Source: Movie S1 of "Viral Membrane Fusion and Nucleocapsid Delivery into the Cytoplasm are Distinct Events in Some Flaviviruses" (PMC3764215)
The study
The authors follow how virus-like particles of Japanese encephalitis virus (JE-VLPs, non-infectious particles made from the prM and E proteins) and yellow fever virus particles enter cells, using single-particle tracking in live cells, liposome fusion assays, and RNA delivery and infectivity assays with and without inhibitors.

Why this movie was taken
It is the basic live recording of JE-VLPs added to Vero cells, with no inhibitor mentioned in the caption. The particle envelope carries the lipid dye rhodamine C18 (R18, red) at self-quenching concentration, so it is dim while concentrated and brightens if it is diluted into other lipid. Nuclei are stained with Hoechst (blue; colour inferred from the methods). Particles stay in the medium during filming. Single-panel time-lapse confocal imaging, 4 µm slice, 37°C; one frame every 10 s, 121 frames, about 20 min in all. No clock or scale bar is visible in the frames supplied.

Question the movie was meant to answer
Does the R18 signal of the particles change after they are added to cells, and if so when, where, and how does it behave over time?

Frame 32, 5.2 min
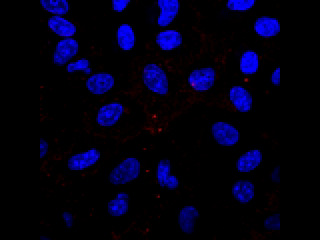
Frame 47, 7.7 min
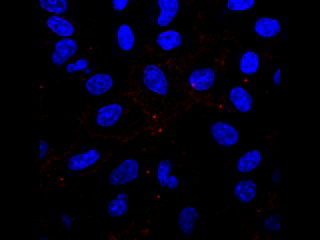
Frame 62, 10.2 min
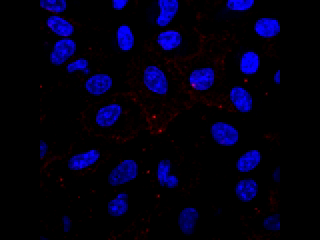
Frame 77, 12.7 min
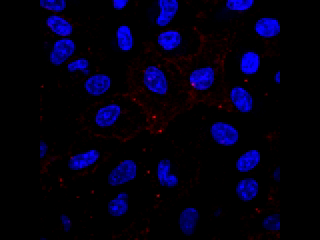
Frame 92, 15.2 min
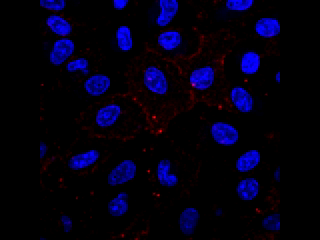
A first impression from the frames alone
Compact spots persist in cells that gain almost no diffuse or border R18. Seen: in several neighbouring cells, bright spots persist for 10–16 min while the surrounding cell stays nearly black. One dim spot above the left-hand nuclear chain is recognisable from about 6.8 min to the end with almost no haze around it. In the central cells, haze and borders build steadily. Inference: the two signals seem uncoupled from cell to cell within one field, so border dye need not be the downstream product of the spots. Dye could reach borders by a separate route, such as contact transfer or free dye from the medium, or spots in the dark cells could be unfused. This is a within-movie version of the difference the notes drew between inhibitor recordings, with dose and display settings held constant.

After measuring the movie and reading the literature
Bright virus spots persist in nearly dye-free cells
Some cells that show almost no spread-out viral dye still carry bright dye spots for 10–18 minutes, but across the field cells with more dye also have more spots, and one spot's dye spread over a cell would be too faint to see, so the dark cells do not show that the two signals are unrelated.

What could not be tested comes first: no movie shows blocked particles or dye alone, fusion of any spot is unproven, and only one spot vanished cleanly enough to ask whether its dye joined the haze.

Virus-like particles with a self-quenched dye were added to Vero cells. A few central cells fill with diffuse red and gain bright borders, while neighbours stay almost black yet hold bright spots. Do the dark cells show that spots and spread-out dye are unrelated?

The spots are real. 20 of 35 early tracks last over 8 min, 8 of them in low haze. The dim spot above the left nuclei is visible from 4.5 min and drifts with its neighbouring nucleus. But the lobed-nucleus cell does gain a weak border, and only 4 of 17 low-haze territories hold a strict spot, against 5 of 5 high-haze ones. Nuclei in dark cells are bright, so missing focus is unlikely.

Cell-by-cell uncoupling fails its own test: over 26 territories haze and spot number rise together, rho 0.72–0.83, and 1 of 2000 random shifts did as well. The dye of one dark-area spot spread over a cell would give about 0.2–0.5 grey, where over 90% of pixels are clipped to zero. Coupled or not, such a cell would look dark.

A weaker idea remains open: the visible spots do not by themselves account for the haze. Total haze is about threefold the strict-spot signal, and the early haze pattern predicts the late one. Many unresolved or earlier fused particles could supply it. Non-fusion transfer is possible but disfavoured: chloroquine and an antibody fragment nearly abolish the field signal in the paper's plots.

Both inhibitor movies contain low-haze areas with spots and a positive overall correlation, although within low-haze territories of the nocodazole movie it is not significant (rho 0.31, p 0.27).

The paper tracks puncta only, excludes those without dequenching, and reports a 251 s plateau then decay in 14 untreated particles. Here 14 of 20 long-lived spots brighten, 4 are flat and 2 fall, resembling inhibitor traces. Adsorbed particles could explain some, and only 17 of 77 tracks pass a strict step test.

Retention of punctate dye after endosomal fusion is known for HIV-1, and lipophilic dyes can mislead uptake studies. I rate this a new case of a known kind, mostly explained by unequal uptake and a clipped display.

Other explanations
1. Much of the haze comes by a route other than fusion (direct transfer, free R18, labelled non-viral material): about 0.25. Against, and stated first: chloroquine nearly abolishes the field R18 rise (Fig 2B), and scFv11-bound particles give no rise until free particles are added (Fig 7C), which is not expected of passive transfer. These traces do not separate haze from spots, and the scFv11 complexes were purified, which could remove free dye. For: haze exceeds spot signal; in two of the four central spots plotted haze was present before the spot; dye was added to the PEG-precipitated fraction before the gradient.
2. Many unresolved or earlier fused particles supply the haze: about 0.4; fits the inhibitor plots and the correlation, untested.
3. Full cell-to-cell uncoupling, as the finding reads: about 0.05; rejected by the correlation.
4. Some dark-cell spots are unfused or adsorbed: about 0.4. For: near immobility, and C, E and F dim soon after appearing. Against this being special to dark cells: similar brightness and lifetime in hazy cells.
5. Dark cells out of the slice: about 0.05.
6. Debris on glass: about 0.15 for some; G moves with its cell, others hardly move.
7. Gain or focus drift explains late brightening: about 0.15; 14 of 20 long tracks rise, 4 are flat, 2 fall.

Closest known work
Nearest: PMC10510587 (opened, passages): HIV-1 with DiD; endosomal fusion keeps the membrane dye punctate, surface fusion dilutes it to loss. Same: a persistent spot need not come with haze. Differs: virus, dye, and a content marker that proves fusion. PMC3764215 (source, opened): trapped dye in puncta; says untreated puncta decay after about 4 min; nothing per cell. PMC5699187 (opened, passages): lipophilic dye transfer to cells did not follow vesicle content and occurred without vesicles; other dyes, no virus. PMC12967523 (opened, passages): R18 enters membranes and moves non-vesicularly to the ER, mainly yeast. PMC2592694 (opened, passages): DiD dengue tracking; no per-cell haze in the passages read. PMC4200421 (search opening only): lipid dequenching without fusion. Left as new: only the per-cell haze and spot counts in this system, and long-lived puncta in the uninhibited movie.

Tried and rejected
Out-of-slice cells: not supported. Full uncoupling: rejected at four spot thresholds and by a shift null. Different spot behaviour in dark cells: not found. Pure gain drift: spots go both ways, though most rise. Haze gain after spot loss: 1 usable event, and sensitivity (2 sd = 1.0 grey) is no better than the best expected gain (0.9), so this null result says nothing. Not run: true cell outlines, fusion marker, dye-only control. Limits: nucleus-seeded territories that are not independent; haze texture may add weak false spots; tracks break and are right-censored; compressed 8-bit video with a clipped black level.

